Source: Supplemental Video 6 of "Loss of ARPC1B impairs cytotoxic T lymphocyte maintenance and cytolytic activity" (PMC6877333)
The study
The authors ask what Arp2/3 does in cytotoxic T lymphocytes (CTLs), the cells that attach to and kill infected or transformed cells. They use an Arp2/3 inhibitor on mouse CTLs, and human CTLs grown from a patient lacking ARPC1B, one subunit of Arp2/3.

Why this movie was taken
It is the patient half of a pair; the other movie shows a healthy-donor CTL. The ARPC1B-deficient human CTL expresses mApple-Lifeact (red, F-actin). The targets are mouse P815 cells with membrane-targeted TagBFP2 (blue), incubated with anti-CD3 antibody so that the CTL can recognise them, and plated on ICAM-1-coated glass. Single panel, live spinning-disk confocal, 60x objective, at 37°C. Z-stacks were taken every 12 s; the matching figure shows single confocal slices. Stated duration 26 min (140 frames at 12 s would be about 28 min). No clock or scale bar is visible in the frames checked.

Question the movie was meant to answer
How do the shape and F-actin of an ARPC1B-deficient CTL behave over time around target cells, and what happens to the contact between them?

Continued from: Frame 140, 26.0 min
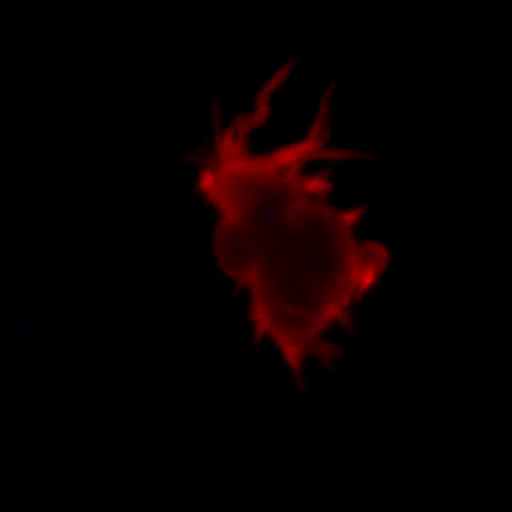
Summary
A CTL must spread F-actin over its target and hold that contact to build a killing synapse. Normally Arp2/3-branched networks support this spreading; without ARPC1B, this CTL works largely through spikes. At 0 min it was moulded against a P815 cell, with a Lifeact-rich interface and a hooked arm. By 1.7 min the arm had thinned to a thread; a replacement finger grew at 2.4–3.0 min and collapsed by 3.9 min. The CTL then spread a sheet over the target (5.6–6.7 min) that shrank by 7.9 min, and contact kept shifting between the upper interface and lower flank. Meanwhile the target sent an extension past the CTL to its far side. From 11.2 to 14.8 min the CTL lengthened and developed a waist, then compacted by 16.5 min while keeping a lower contact. Between 16.5 and 19.6 min the target slid around the CTL along this extension, and the contact re-formed as a cup at the opposite shoulder until about 24 min. At 26 min the CTL was still spiky with no visible target.

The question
The movie answers partly. It clearly shows an irregular, continually remodelled CTL whose F-actin concentrates in a thin cortex, tapered spikes and transient knots, with only brief sheets (0, 3.0, 6.7, 14.8 and 26.0 min). Contact is not absent: it persists for about 24 min, but its footholds keep moving and individual arms fail, so it is unstable more than unable to form. In the healthy-donor movie, the CTL meets its target at about 2 min with a broad, F-actin-rich front, has a less spiky outline and still holds one region of the target at the end. Target-membrane signal bleaches strongly, which hides the target's relocation, but its final fading outpaces a neighbouring P815 cell, so focus, departure or death must also contribute. Killing cannot be judged. One cell of each kind, starting at different stages of contact, cannot assign these defects to ARPC1B loss.

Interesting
1. The CTL still makes a smooth-edged sheet (6.7 min), but it is short-lived. Residual ARPC1A-containing Arp2/3 might start sheets without sustaining them. ARPC1B-deficient platelets likewise show prominent filopodia and limited lamellipodia despite increased ARPC1A [PMC5382316]. The sheet is clear; the cause is uncertain. Acute Arp2/3 inhibition or ARPC1A knockdown in patient CTLs, and ARPC1B re-expression, would test this.

2. The body moves toward a tail whose tip stays nearly fixed (2.4–3.0 min), and rear spikes lengthen as it withdraws. Spikes may serve as integrin-anchored tethers pulled by myosin. I am moderately confident of anchoring, less of the motor. LFA-1 blockade, myosin II inhibition and reflection imaging of adhesion to ICAM-1 would test it.

3. The target-membrane signal on the CTL's far side is a target extension, linked to the target by an unbroken band (3.0–7.9 min), and the target body later moves along it to the shoulder (16.5–23.0 min). I am confident of the extension and fairly confident of the relocation. Whether the CTL's hook pulls the target or the target crawls is unknown. Full z-stacks, tracking P815 cells without CTLs, and cutting the hook with a laser would separate these.

